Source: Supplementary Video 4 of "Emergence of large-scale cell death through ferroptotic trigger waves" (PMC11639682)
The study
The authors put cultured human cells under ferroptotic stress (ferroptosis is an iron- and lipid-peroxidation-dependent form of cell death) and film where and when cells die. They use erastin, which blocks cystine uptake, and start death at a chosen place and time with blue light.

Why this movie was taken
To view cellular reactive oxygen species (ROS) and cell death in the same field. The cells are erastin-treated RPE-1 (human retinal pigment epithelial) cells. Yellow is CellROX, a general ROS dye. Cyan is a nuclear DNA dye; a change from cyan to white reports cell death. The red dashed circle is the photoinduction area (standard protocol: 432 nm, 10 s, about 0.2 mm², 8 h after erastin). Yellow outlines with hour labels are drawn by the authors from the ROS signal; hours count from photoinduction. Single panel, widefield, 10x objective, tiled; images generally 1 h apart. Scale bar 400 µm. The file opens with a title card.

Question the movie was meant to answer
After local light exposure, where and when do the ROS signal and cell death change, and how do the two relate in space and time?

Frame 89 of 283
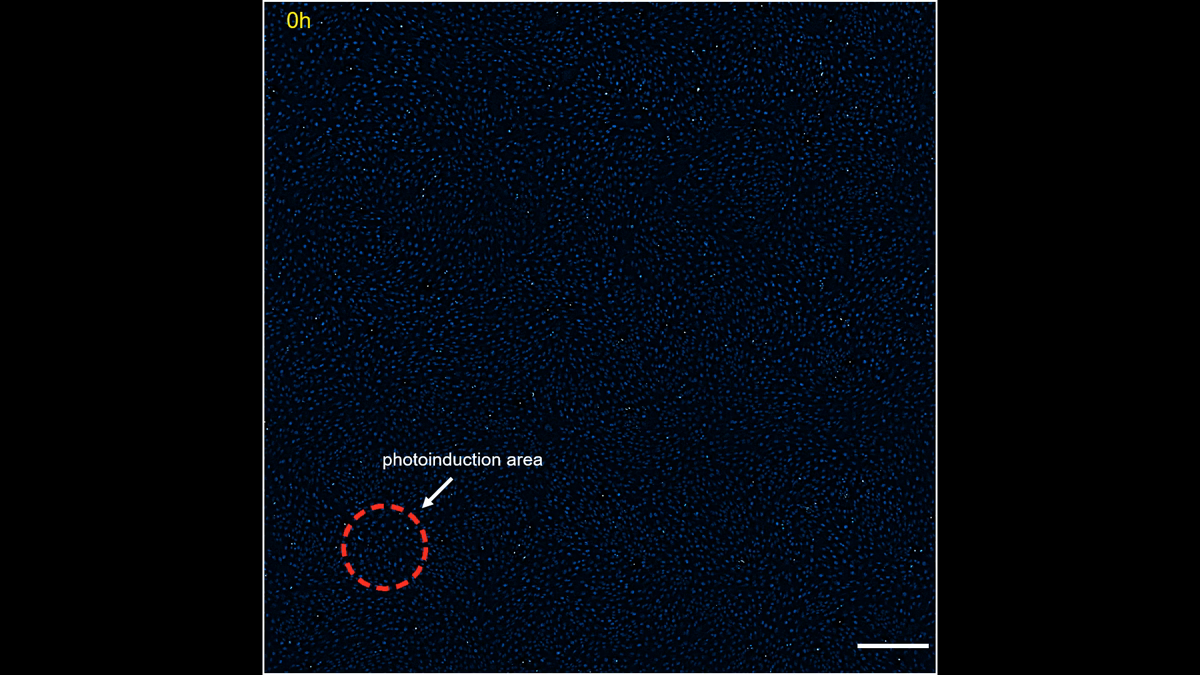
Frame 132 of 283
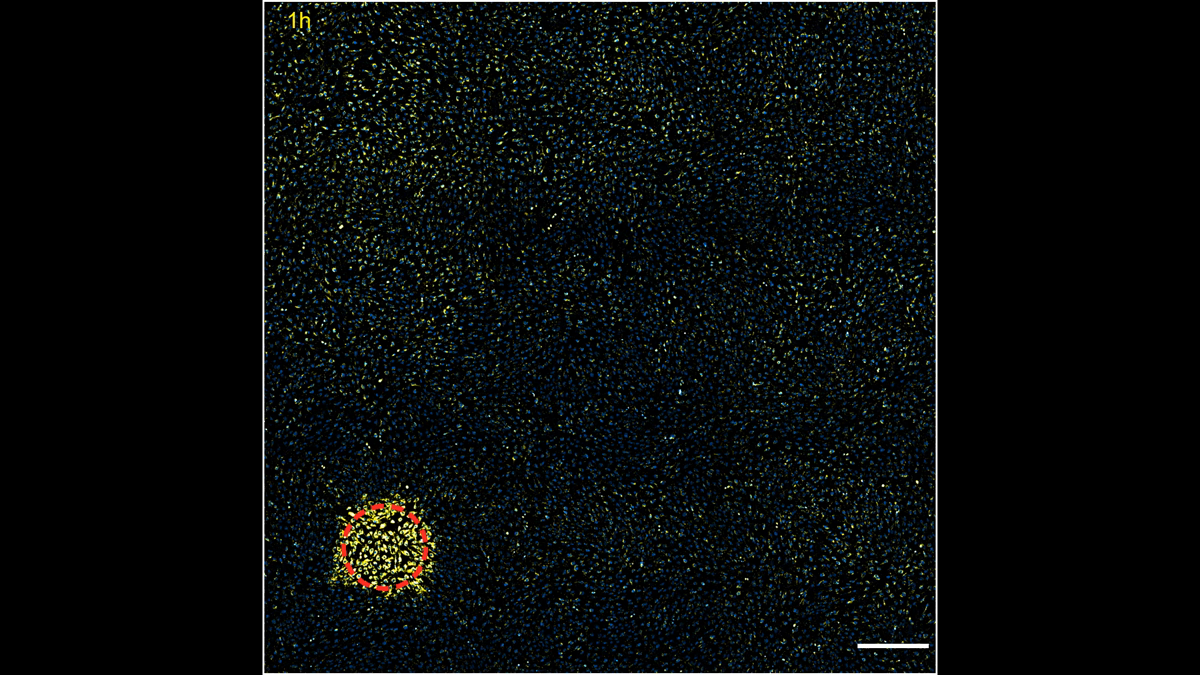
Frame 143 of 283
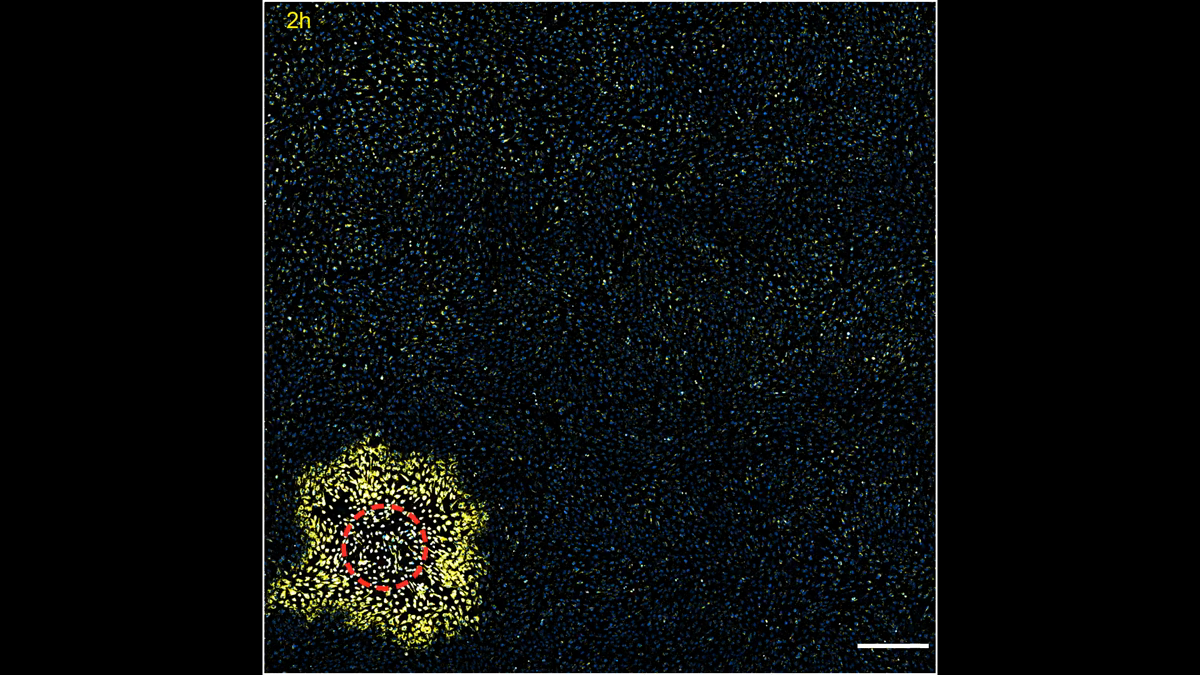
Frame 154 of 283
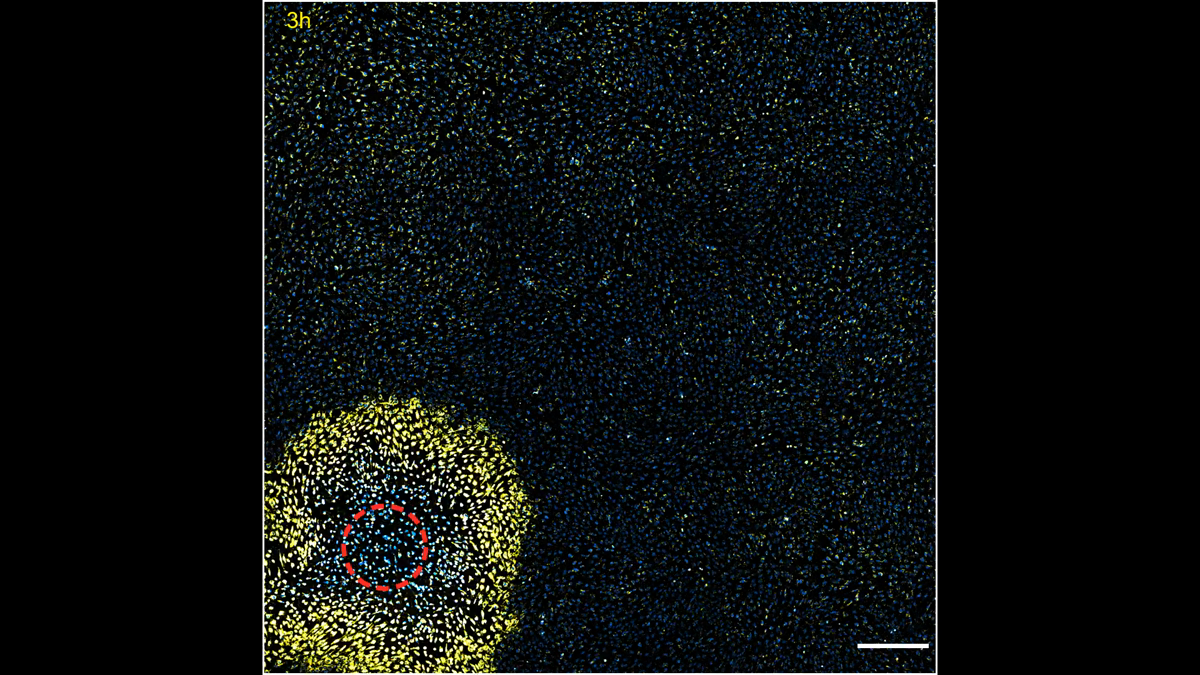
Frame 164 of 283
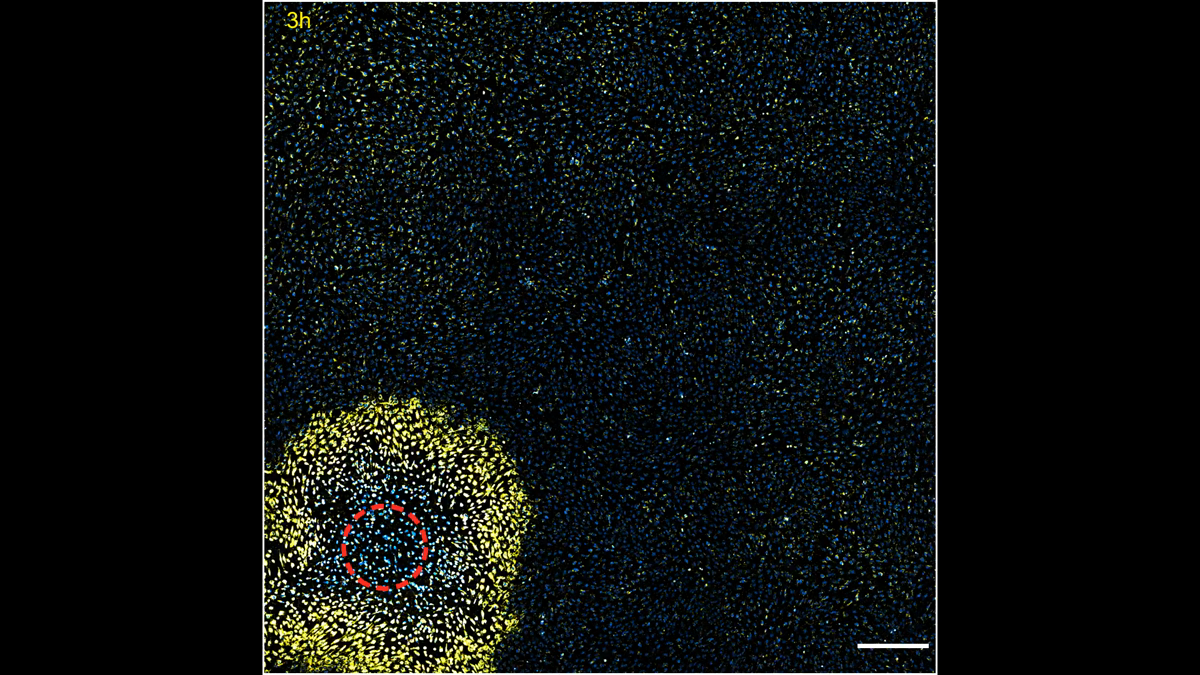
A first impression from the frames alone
The wave seems to start late: about 50-90 µm of spread in the first hour, then about 200-380 µm in the next. Seen: at 1 h the CellROX edge is at or only 50-90 µm past the circle, and the next hour adds 200-380 µm. Inference: at the later speed of about 5 µm/min, 50-90 µm takes only 10-18 min. Lit cells would then have waited some 40-50 min before spread reached its normal pace. Once moving, the wave crosses a cell spacing of a few tens of µm in minutes. Light-started ignition may therefore be slower than relayed ignition, or a minimum mass of oxidized cells (critical nucleus) may be needed before neighbours are recruited. A tight starting radius would also slow a trigger wave. The notes give the distances but do not draw out this lag.

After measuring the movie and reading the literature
A slow first hour before the death wave
In this one movie the oxidation wave has barely left the lit spot at the image marked 1 hour and then advances steadily; a sister movie shows a much shorter delay, and the cause (slow build-up of oxidation in the lit cells, or a loosely known start time) was not tested.

What could not be tested comes first. With one image per hour, the lag rests on one interval, one label and one wave. Nothing in the opened files varies lit radius or gives the time of the light pulse, so the cause is untested.

What is seen: in this erastin-treated RPE-1 layer the CellROX edge at 1 h lies a median 40 µm outside the lit circle (11-57 µm by threshold), and an hour later has moved 297 µm further; all 13 directions gained at least 200 µm. The front then runs at about 5 µm/min. Departure from the circle edge falls about 52 min after label zero by the direct estimate. Drift and display threshold do not explain it.

The long lag appears in 1 of 2 oxidation movies. In Video 3, with an equal circle, the front is already about 190 µm out at 1 h, a direct lag near 16 min. A straight line through its later points would give 47-63 min, but that front accelerates, so I do not count it. In the death-dye movies, nuclei brighten at the circle by 1 h in 2 of 4 and clearly only by 2 h in 2 of 4.

The likeliest cause is that lit cells charge slowly. The paper shows ROS in the lit area climbing for about 45-60 min, more slowly at lower dose, and its model, with the disc raised at once, shows no lag (read by eye). Against this, half-maximal ROS comes by 20-25 min and some cells outside the circle look bright by 30-45 min. Label slop is nearly as likely: Methods give no light-to-image time, and Extended Data Fig. 4c seems to plot at 0 h the image the movie labels 1 h.

A critical nucleus is less likely but not excluded. Here, curvature without lag predicts 360 µm at 1 h instead of 280; the best fit keeps 46 min of lag. In Video 3 the best fit is the reverse, zero lag and a 185 µm critical radius. Equal circles with unequal lags argue against size alone.

The late start is drawn in Extended Data Fig. 4 and the slow charging in Extended Data Fig. 3; only the explicit lag is added. The nearest other paper opened, PMC11947162, reports neighbours dying with a delay, without a front fit. I score this as real in one movie, mostly already plotted, with cause open.

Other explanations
1. Clock zero or label slop, about 35% as the main cause. For: whole-hour labels; Methods give tiled images 'generally' at 1 h and no time between light and the next image. Extended Data Fig. 4c places the first ROS image (front about 0.3 mm) at tick 0 h, which the movie labels 1 h (a tick convention could explain it). Start of death differs by up to about an hour among 4 movies. Against: Extended Data Fig. 4d agrees with the movie. Untested: no time stamps.
2. Critical nucleus or curvature slowing, about 12%. For: Video 3 is fitted best with zero lag and a large critical radius (185 µm, rmse 23). Against, in this movie: zero lag predicts 360 µm at 1 h (measured 280), rmse 39 against 24 µm for the best fit (rc 60 µm, lag 46 min). Nine points, no significance test, and a speed that rises with time would fit too. Equal circles gave lags of about 52 and 16 min, which size alone does not explain. The model disc starts at once. No opened movie varies lit radius.
3. Dye difference, about 8%, untested: C11-BODIPY may report earlier than CellROX, or its imaging light may prime cells. One movie per dye.
4. Display or drift artefact: tested and rejected for the 1-2 h edge.

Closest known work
PMC11639682 (the source; opened): same experiment; plots the late start and the slow lit-cell ROS rise. Left as new: the measured lag (about 52 min here, about 16 min in Video 3), which the passages read do not state.
PMC11947162 (opened by passages), the nearest other paper: light-driven GPX4 degradation; lit cells oxidize and die, neighbours follow 'with a delay'. Differs in trigger and range, with no front-radius fit in the passages returned.
PMC13503882 (review, opened by passages): threshold-dependent spread in general terms; no start-up lag in the passages returned.
PMC13440254 (review, not opened; opening lines only).
A search on critical nuclei in cell trigger waves returned nothing relevant; that the idea is standard for bistable waves is established knowledge.

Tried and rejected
The first automatic edge finder picked up the scale bar and label in some directions (values near 3100 µm); its means were discarded and text masked in a check. Per-direction lag averages in a check were spoiled by directions cut by the frame edge; medians used instead (the usable directions gave about 31-69 min). The line-extrapolated lag for Video 3 was 47-63 min, which on its face agrees with this movie; I do not use it because that front speeds up from about 260 to about 400 µm/h and the line misses the early points. A reader who prefers extrapolation would call the lag repeated. Death-dye profiles for Video 2 were too uneven for a clean front. Drift and display scaling tested and rejected for the edge.

